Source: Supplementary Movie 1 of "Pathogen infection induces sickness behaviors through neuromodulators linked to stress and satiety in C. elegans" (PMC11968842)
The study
The authors place adult C. elegans on lawns of the pathogen Pseudomonas aeruginosa PA14 or the non-pathogenic food E. coli OP50, and test which neurons and neuropeptides affect feeding, movement and survival. Feeding is scored by counting pharyngeal pumps (movements of the grinder) over 20 s.

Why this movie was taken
It is an example of the recording condition used for counting pumps, and the OP50 counterpart of a second movie made on PA14. It shows one mutant lacking the neuropeptide gene flp-13, on OP50. Single panel, greyscale, with no fluorescent marker, printed clock, label or scale bar. The clip is described as 20 s long; such videos were slowed to 1/4 speed for counting, but this file appears to play at about normal speed. The time on the bacteria before filming is not stated for this movie, and the scale is not given. About half of the file's frames are duplicates.

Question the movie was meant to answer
What do locomotion and pharyngeal pumping look like in a flp-13 mutant on non-pathogenic bacteria over 20 s?

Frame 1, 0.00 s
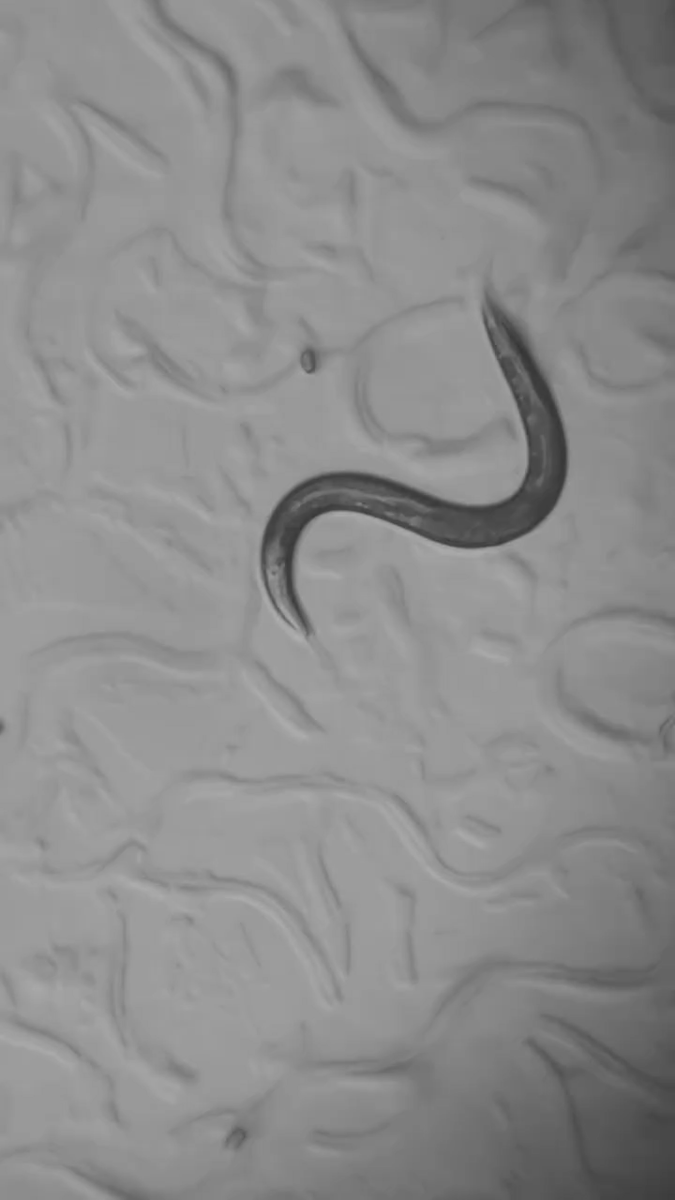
This is an adult C. elegans hermaphrodite lacking the flp-13 gene, which encodes FMRFamide-like neuropeptides, on a lawn of E. coli OP50. Two motor systems share the animal. Along the body, cholinergic motor neurons contract the wall muscle on one side while GABAergic neurons relax the other, and these alternating bends push the worm over the agar. In the head, the pharynx is a nearly self-contained neuromuscular pump: MC neurons pace it, M3 neurons help end each contraction, and the grinder in the terminal bulb crushes bacteria before they enter the gut. In other work, flp-13 peptides released from the ALA neuron help quiet feeding and movement during stress-induced sleep. The experiment asks what both behaviours look like without them on harmless food.

The worm now holds a smooth S, with opposing dorsal and ventral bends, the posture of a crawling animal rather than a limp or straight one. The finely drawn-out end is probably the tail, and the paler, blunter end, where a translucent pharynx would lie, probably the head. The dense midbody fits intestine and gonad. Grooves throughout the lawn record earlier crawling, and the small ovals are probably laid eggs. A single frame cannot show speed, direction or pumping.

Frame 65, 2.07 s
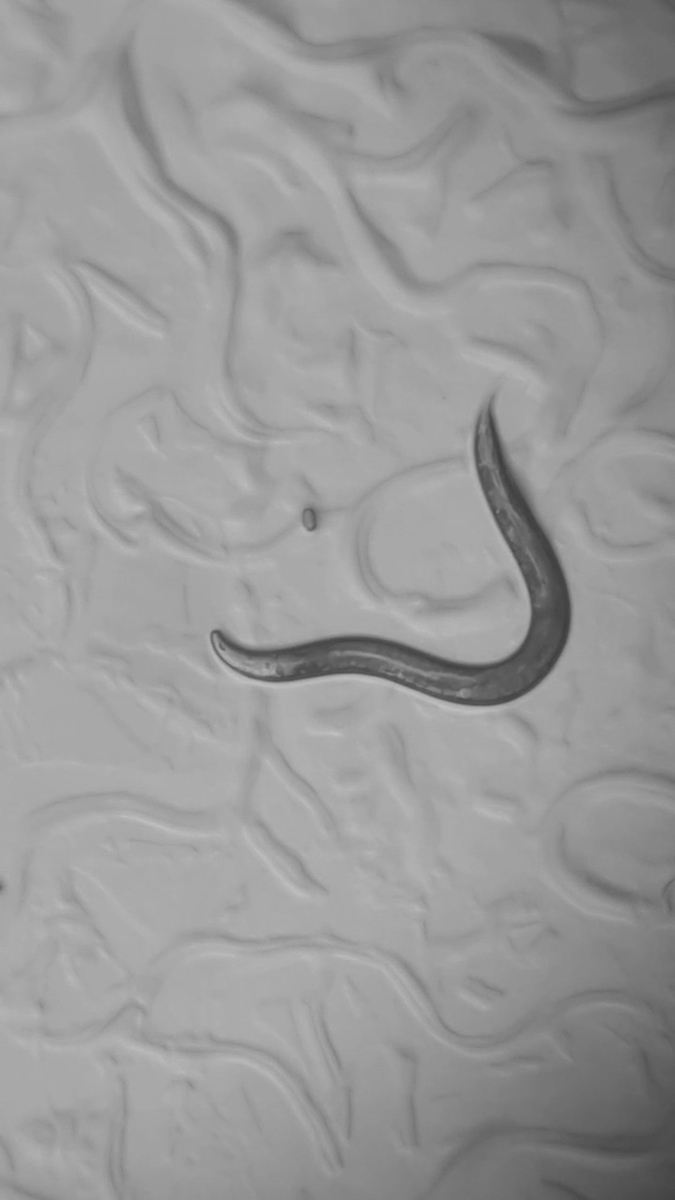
The worm backs up briefly, stops for a moment and starts forward. In the first 0.7 s it slides tail-first by about 13% of its length, judged against the stationary egg because the field was shifted during filming. The head draws out of its hooked bend, exposing the groove it had occupied, and the tail pushes out behind. The trunk is still only from about 0.7 to 0.9 s. It then creeps forward by 5–6% of body length by 2.07 s, while the head bends to the side opposite its first hook.

In other work, AVA interneurons and A-type motor neurons drive such reversals, and AVB and B-type motor neurons drive forward crawling, so this circuit probably switched here. No trigger is visible, and short reversals also occur spontaneously. The flp-13 mutant can thus change direction quickly and move its head independently.

The pale pharynx strengthens the head identification. The grinder is the dark spot in the terminal bulb. During the reversal the moving field hides its strokes, but from about 1 s it rocks back and forth near 6 times per second: the worm is pumping.

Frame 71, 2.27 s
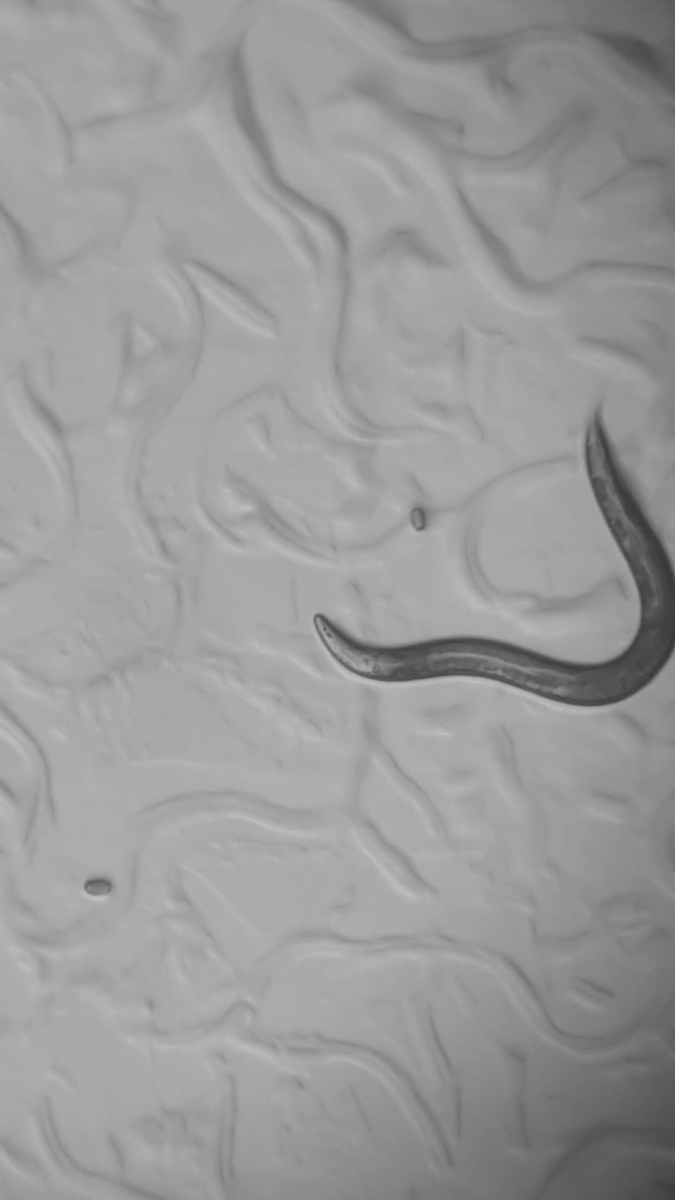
The worm is now clearly crawling forward, which confirms the switch out of reversal suggested in the last note. Measured against the stationary egg, the trunk and tail each advance along the body's own line by about 1.6% of body length in 0.2 s, roughly 8% per second. That is faster than the first creep but well below the pace of the reversal. The deep posterior bend hardly moves over the agar, while pale internal features of the trunk slide headward past it. The body is therefore threading through its own curve, as expected when agar resists sideways slip and bending is turned into thrust. B-type motor neurons, known from other work to sense bending and pass it backward, probably sustain this.

Late in the interval the head uncurls from its hook and points more nearly ahead, carrying the nose about 3% of body length. Head muscles are probably relaxing on one side and contracting on the other.

The second egg was already at the edge of view, so it was not laid now. The grinder stays visible, but this interval holds only about one stroke.

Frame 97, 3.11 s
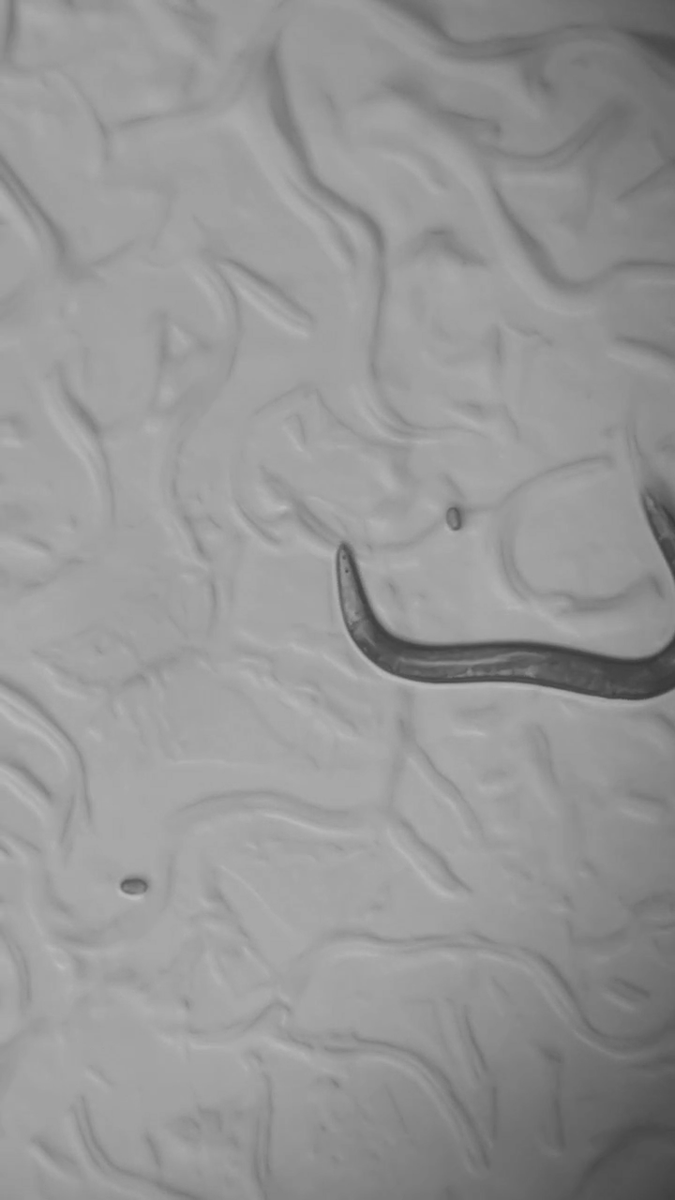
The worm speeds up and starts a new body bend at the neck. Relative to the stationary eggs, the trunk advances along its own line by about 10% of body length in 0.84 s, leaving an empty groove behind the tail. Its pace doubles, from near 8% to about 16% of body length per second by 2.9 s, so drive from the B-type motor neurons is probably rising. The posterior bend and the new neck bend both stay nearly fixed on the agar as the body threads through. The neck bend deepens toward the same side as the posterior one, while the shallow opposite bend between them flattens. Head and neck motor neurons probably set each bend, which B-type neurons then pass tailward.

The nose also makes a smaller swing: in by about 2.8 s, outward near 3.0 s, then back in. This resembles foraging movement, which in other work uses head circuits including RME, OLQ and IL1 neurons. The mutant thus combines travel with head searching. The terminal bulb remains visible, but the shifting field blurs it too much to follow each grinder stroke here.

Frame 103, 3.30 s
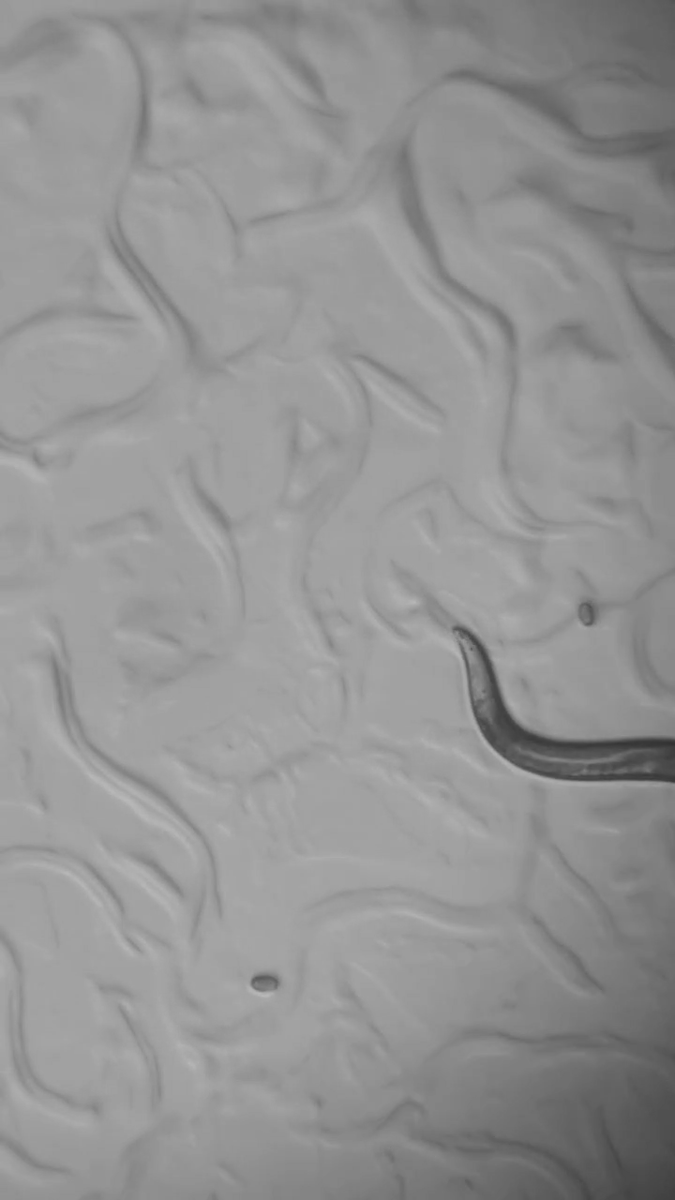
The worm keeps crawling forward, a little more slowly than at its peak, and begins to curve its head the other way. Relative to the stationary eggs, the trunk advances by about 2% and the nose by roughly 3% of body length in 0.19 s. The neck bend stays in place on the agar while the pale pharyngeal region slides forward out of it, so the body is still threading through its own curve.

Through 3.17 s the head continues the line of the neck bend; from 3.20 s, and clearly by 3.30 s, the nose tips toward the outer side of that bend, making a small S. Head muscles on that side are probably contracting as their opponents relax. This may start the next opposite body bend or be another brief foraging swing; only its spread to the neck would decide. The nose also meets an old groove running that way, which could guide it.

The tail has left view as the field follows the head, and the interval is about one grinder stroke long, too short to show a rhythm.

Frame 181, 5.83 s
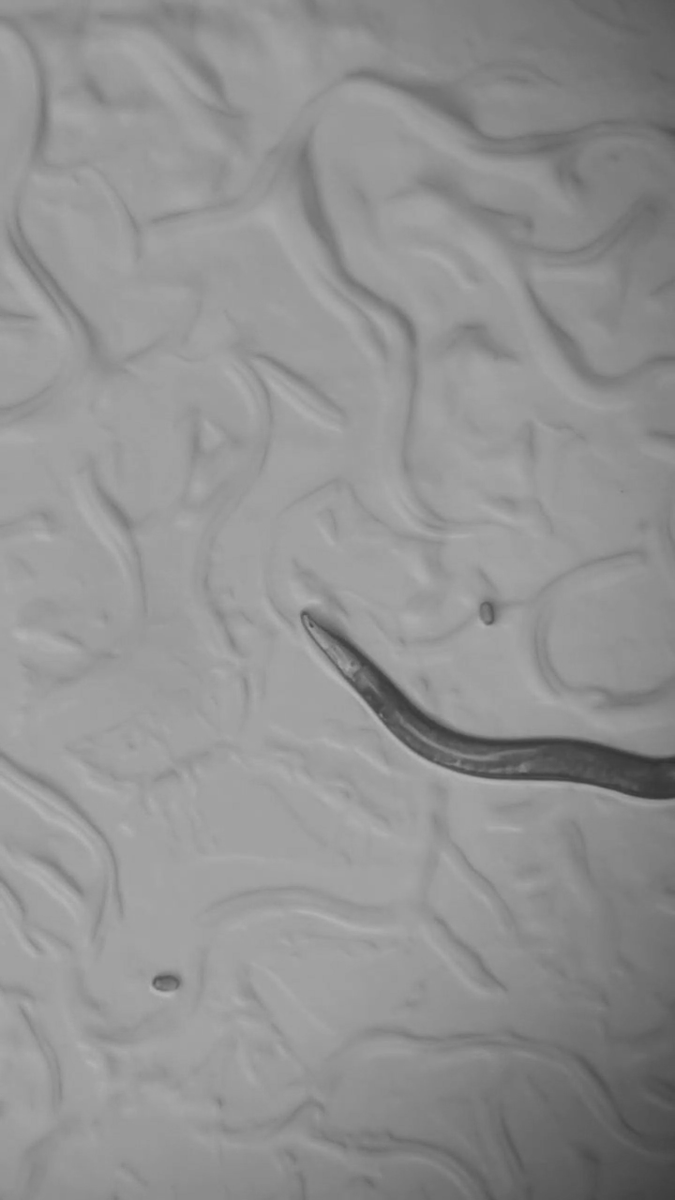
The worm brakes from steady crawling to a near standstill while it goes on pumping. Against the stationary egg, the trunk advances only about 4% of body length, mostly in the first 0.7 s. The nose moves farther, a little over one body width, partly because the head swings outward. From about 4.98 s the nose and terminal bulb scarcely travel, so little thrust is reaching the front. Slowing on food is normal and can favour feeding; in other work, serotonin promotes such dwelling and PDF peptides oppose it. Which signals act here is unknown.

The outward head swing left open in the last note did reach the neck, opening its tight bend by 3.72 s. The head then hooks strongly to that side near 4.56 s and straightens by 4.98 s, so no lasting opposite bend follows. Head muscles probably completed this searching movement while the B-type motor neurons driving the trunk quieted.

The grinder, the dark spot in the terminal bulb, rocks along the pharynx about 6 times per second, some 15 strokes in the interval. The pharynx thus keeps its own rhythm as the trunk stops.

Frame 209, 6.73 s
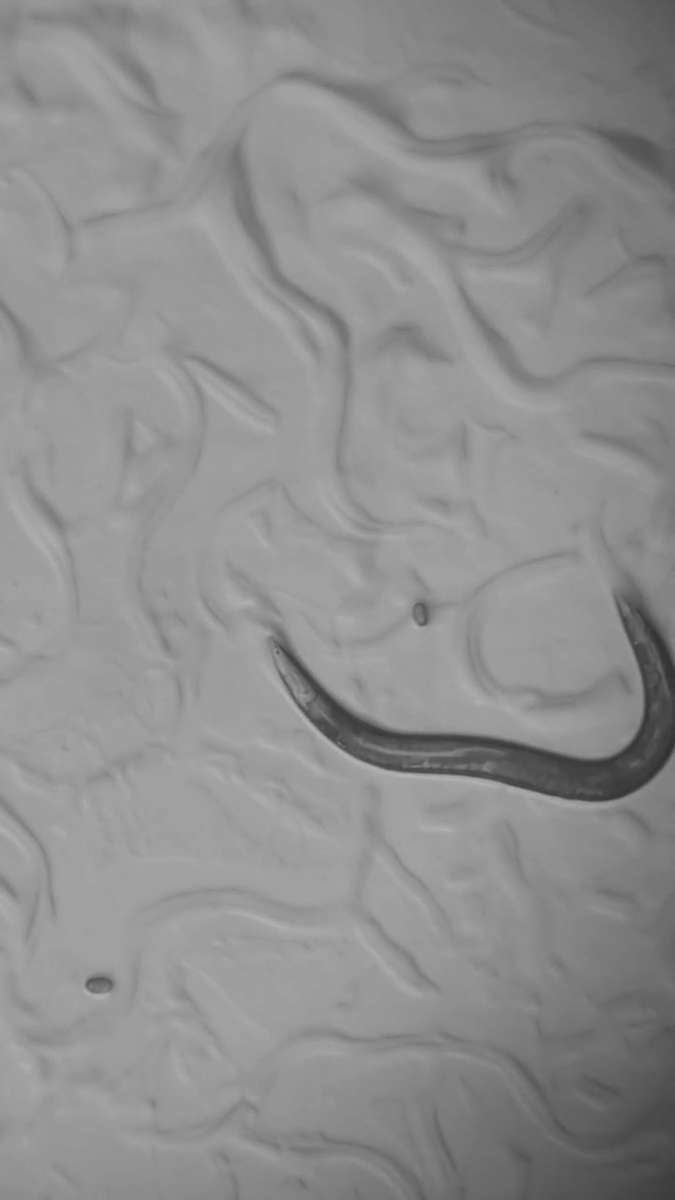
The worm ends its pause by reversing, so the standstill was a short gap between forward and backward crawling rather than the settled dwelling suggested in the last note. Relative to the stationary egg, the nose holds its place until about 6.2 s, then retreats by roughly one body width (about 7% of body length) by 6.73 s, leaving a short groove ahead of it. The tail, back in view, slides into the groove it made on the way in, and the trunk moves tailward by 4–5% of body length. The whole body is therefore moving backward, not just the head shortening. The neck bend stays fixed on the agar while the head is drawn into it, so the bend now travels headward along the body, the reverse of forward crawling.

AVA and A-type motor neurons probably took over again. The trunk backs at 8–9% of body length per second, about half the average pace of the first reversal, so this is a gentler retreat. No trigger is visible, and spontaneous reversals are common on food. The grinder keeps rocking as the worm backs up.

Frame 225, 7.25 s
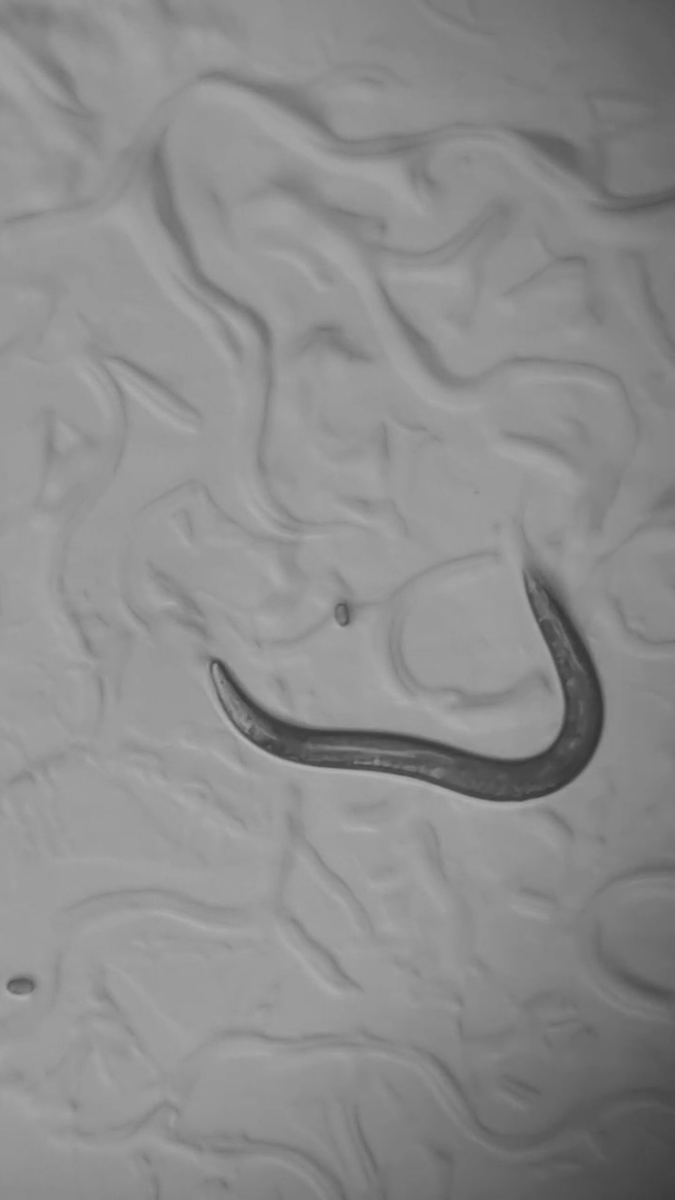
The worm continues backing up, but the reversal runs down by the end. Against the stationary egg, trunk and tail each shift tailward by about 4% of body length in 0.52 s. The first part keeps the pace of the last note; from about 6.9 s it falls steadily, and pale marks in the trunk slide only slightly after 7.1 s. The tail re-enters its old groove while the deep posterior bend stays nearly fixed on the agar, so the body is still threading backward through its own curve. Drive from AVA and A-type motor neurons is probably waning, which could lead to a pause or forward crawling; neither is established yet.

As the trunk slows, the nose tips toward the outer side of the neck bend near 7.0–7.1 s, then swings back by 7.25 s. Such a brief swing with little trunk change suggests that head muscles remain active on their own, as in the earlier pause. The grinder also keeps its rhythm near 6 strokes per second, so this reversal does not visibly interrupt feeding.

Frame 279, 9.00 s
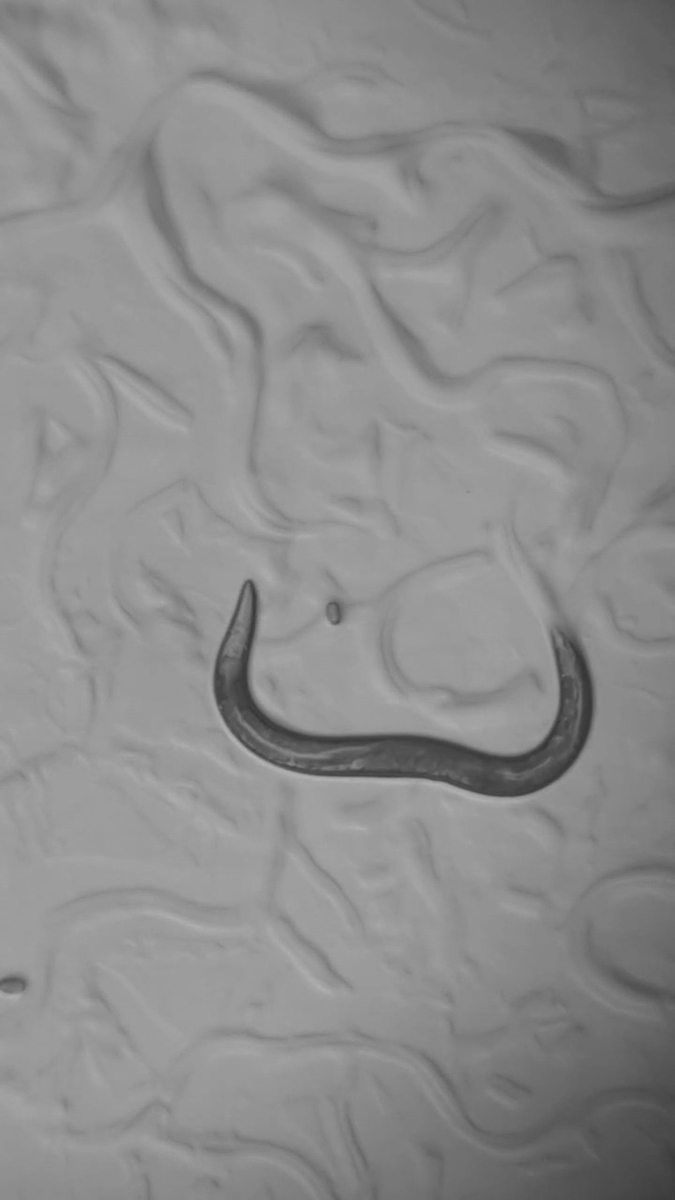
The worm ends its reversal with a pause, then crawls forward on a new heading. The tail stays in place against the stationary egg until about 7.8 s, then is drawn headward by about 11% of body length by 9.00 s, reopening the groove it had backed into. The run is uneven: an early burst near 13% of body length per second, slower travel from about 8.1 to 8.7 s, then a pickup. AVB and B-type motor neurons have probably regained control, with fluctuating drive.

The head commits first, curling toward the inner side of the neck bend while the tail is still at rest. The neck bend deepens as the body follows into it, so the worm becomes U-shaped and the head now points roughly 45° or more away from its earlier line. In other work, SMD and RIV neurons help steer turns after reversals; they may act here. The nose also swings inward again near 8.7 s, then straightens, so searching continues during travel. Through the pause and the new run alike, the grinder makes about 6 strokes per second.

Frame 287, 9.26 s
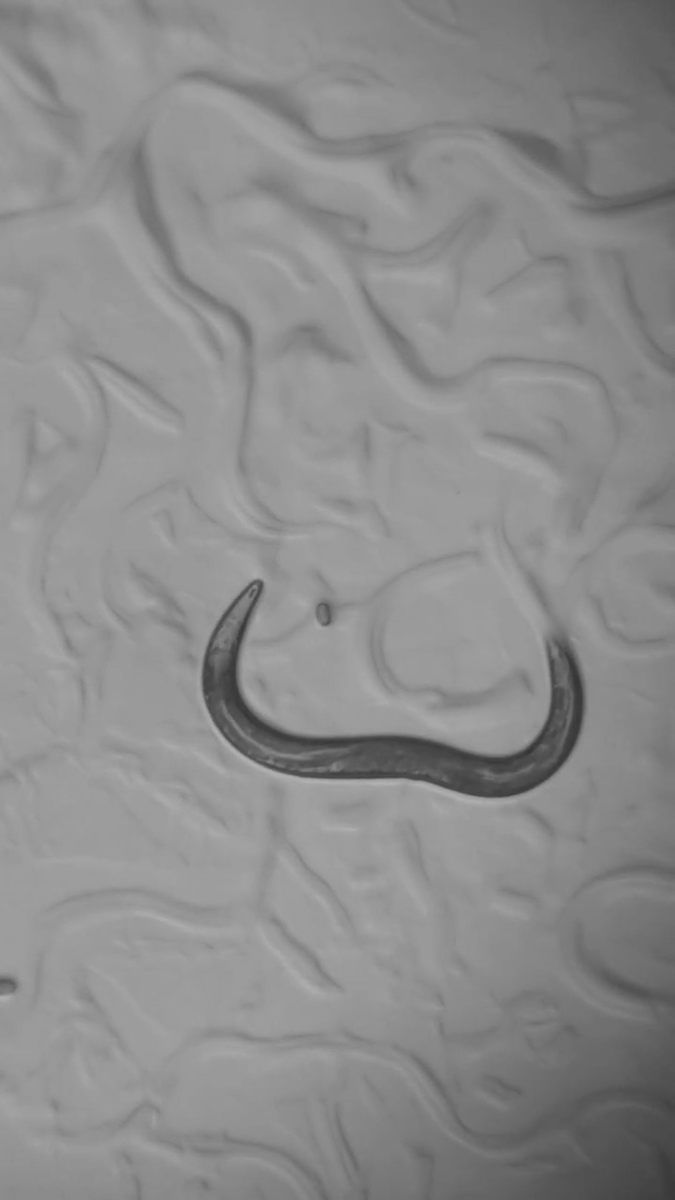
The worm creeps forward while its head makes another quick searching swing. Relative to the stationary egg, the tail and the boundary between pharynx and intestine each move headward along the body by only about 1.5% of body length in 0.26 s. That is roughly a third of the pace of the fastest run, so the pickup seen just before was not sustained. Both large bends stay fixed on the agar, and the body still threads through them, which suggests weak rather than absent drive from B-type motor neurons.

The head is faster than the trunk: the nose curls toward the inner side of the U by 9.16 s, then partly uncurls by 9.26 s. Head muscles probably contract on the inner side and then relax, as in the earlier foraging swings, and the head stays angled further into the turn than before.

A small oval outline appears near the mouth from 9.13 s. It may be the buccal cavity or anterior pharyngeal lumen, but a slight head roll or focus change could also reveal it, so it does not establish a pump.

